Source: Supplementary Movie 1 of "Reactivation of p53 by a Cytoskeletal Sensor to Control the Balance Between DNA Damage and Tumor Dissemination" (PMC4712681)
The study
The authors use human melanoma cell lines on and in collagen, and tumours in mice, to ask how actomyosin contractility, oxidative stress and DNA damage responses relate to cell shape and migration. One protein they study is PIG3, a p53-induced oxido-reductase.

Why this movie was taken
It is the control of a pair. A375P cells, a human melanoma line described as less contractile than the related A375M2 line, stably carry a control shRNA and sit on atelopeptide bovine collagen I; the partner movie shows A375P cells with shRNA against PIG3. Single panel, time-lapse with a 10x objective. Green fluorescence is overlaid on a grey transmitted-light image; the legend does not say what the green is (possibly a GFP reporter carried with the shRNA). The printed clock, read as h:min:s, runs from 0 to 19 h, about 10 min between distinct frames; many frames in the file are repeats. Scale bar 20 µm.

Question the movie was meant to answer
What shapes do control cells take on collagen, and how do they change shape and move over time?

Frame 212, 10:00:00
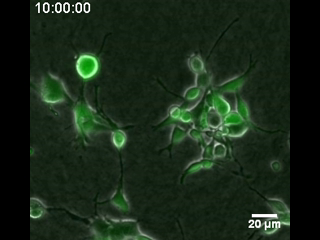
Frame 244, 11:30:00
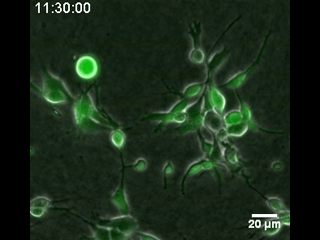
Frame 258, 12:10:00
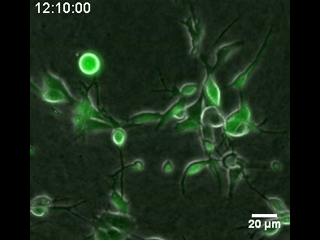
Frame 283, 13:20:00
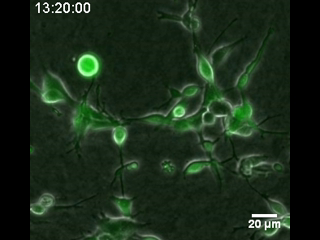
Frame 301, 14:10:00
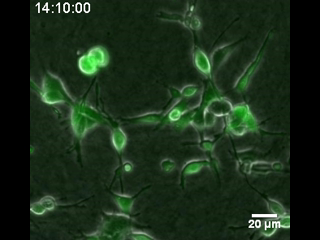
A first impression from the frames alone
Nearly four hours rounded before division in the least anchored cell. Seen: the cell loses its taper and becomes a perfect sphere at about 10:20 and splits only at 14:00-14:10, while neighbours whose rounding was seen split after roughly 70 min or less. A faint oblique band crosses it from 13:00. Inference: if rounding marks mitotic entry and the band is a chromosome plate, the delay was long before and also during alignment, as with a sustained spindle checkpoint. Alternatively it detached in G2 and entered mitosis later. Established: confinement, poor adhesion, tetraploidy, DNA damage and light exposure can all prolong mitosis, so the cause cannot be read here.

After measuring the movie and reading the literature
Round cell divides late, then merges back
One loosely attached melanoma cell stayed spherical for about 3 h 40 min before splitting in two, which need not mean a long mitosis because these cells are often round anyway, and two hours later its two halves merged back into one cell.

What cannot be tested comes first: the movie has no nuclear marker, so the length of mitosis in this cell is unknown.

The timing itself holds. The bright isolated cell loses its taper at 10:20-10:30, is spherical at 23 of 23 time points to 14:00, and is two cells at 14:10. Before 10:20 only 8 of 62 time points are as round. Two clear neighbours took about 70 and 80 minutes from rounding to splitting, but they began spread, so the comparison is unequal.

Calling the whole interval mitosis is not shown. The paper scores about half of control A375P cells on this collagen as rounded. The same cell is round again at 17 of 17 time points from 16:20, and one A375M2 cell in Movie 3 is round at 114 of 115 without dividing. I favour detachment in interphase with mitosis starting around 12:00-13:00 (60%) over arrest throughout (25%).

The supposed chromosome plate is weaker evidence than it looks. At 13:00-13:40 the band beats 12 of 12 earlier windows in the round phase, yet 26 of 58 windows in red and 3 of 58 in green from the tapered period equal or exceed it. It lies 10-45 degrees off the angle expected from the daughters. Texture was also strong at 3-6 h. No plate was seen in the neighbours, so there is no positive control.

What followed is clearer. The two daughters stay apart until 16:00, form a peanut at 16:10 and one sphere by 16:20; the merged volume proxy (9,324) matches the daughters' sum (9,195). Among five divisions whose daughters I could follow, chosen by eye and not a rate, three re-merged: this cell and two in Movie 2 (two at 3:30, one by 4:40; two at 3:40, one by about 8:30). Two did not: the top pair in Movie 1, still two bodies at 10:50, and a Movie 3 pair two-lobed for 13 hours. Two of the three merging cases carry PIG3 knockdown, so no claim about control cells as a group is made. Furrow regression and a binucleate product are inferred.

The paper does not report any of this in its text, Figure 3, Figure 7 or Figure S3. The nearest work is slow G2 and early mitosis with binucleation in non-adherent fibroblasts; late loss of constriction, rejoining sisters in spheroids and BRAF-driven furrow regression are also known. This is a new case of a known kind, with cause untested.

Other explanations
1. Mitosis for the whole 3 h 40 min, as with a sustained spindle checkpoint (about 25%). For: 23 of 23 spherical time points, sharp onset, then a split; poor adhesion delays early mitosis elsewhere (PMC9030014); cytokinesis then failed. Against: no mitosis-like sign before about 12:00; round interphase cells are common here.
2. Another cause or timing of rounding, such as death-like stress, or rounding after mitotic entry had been missed (about 15%). Against stress: the cell survives to 19:00.
3. Band is optical or organelle texture, not a plate (about 35%, can hold with any of the above). For: tapered-period windows match it; orientation 10-45 deg off. Against: five successive frames, two channels of the same composite (not independent), larger than 12 of 12 earlier windows in the round phase.
4. Re-merging is one daughter hiding behind the other (about 5%). Against: peanut intermediate and volume proxy of merged cell matching the daughters.
5. Fusion after complete abscission instead of furrow regression (about 10%). The bridge cannot be seen; not excluded.
6. Causes (weak adhesion, BRAF, DNA damage, earlier tetraploidy, light, high GFP): not separable in one cell.

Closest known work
Nearest: PMC9030014 (opened). Non-adherent fibroblasts: prolonged G2, delayed early mitosis (at 60 min 50% still in prometaphase; >70% of adherent cells at or past cytokinesis), no division, about 60% binucleate. Same: weak adhesion with slow G2/M and failed cytokinesis. Differs: normal fibroblasts, nocodazole release, true suspension. What is left as new is only an untreated A375P cell on collagen showing a long round phase and then re-merging in sequence.
PMC3741384 (opened): suspended GD25 cells stall as doublets; a portion lose the constriction, about 19% binucleate after re-attachment.
PMC9287415 (opened; again top of search): BRAF V600E causes furrow regression with mitotic duration unchanged, in zebrafish melanocytes and RPE-1 cells; A375 carries this mutation (established knowledge).
PMC5438690 (opened): spheroid daughters rejoin into one round cell within about an hour; attributed to axis misorientation.
PMC5823655 and PMC10104879: abstracts only.

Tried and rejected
Repeated or spliced frames as the source of the interval: rejected. Band as a feature unique to the last hour: came out against, tapered-period windows match it (26 of 58 red, 3 of 58 green). Texture rise as a mark of mitotic entry: not specific. Movie 2 cell A as a strict repeat of the sphere: came out against (6 of 21). Plate in the two clear neighbours: none seen, so plate-to-split could not be compared and the method lacks a positive control. Fate of the bottom neighbour's daughters: they flatten at the frame edge, undecidable. A cluster pair near 10:40-10:50 and multi-lobed divisions at 16:30-19:00: too crowded or not measured. A second Movie 3 pair: crop missed it.

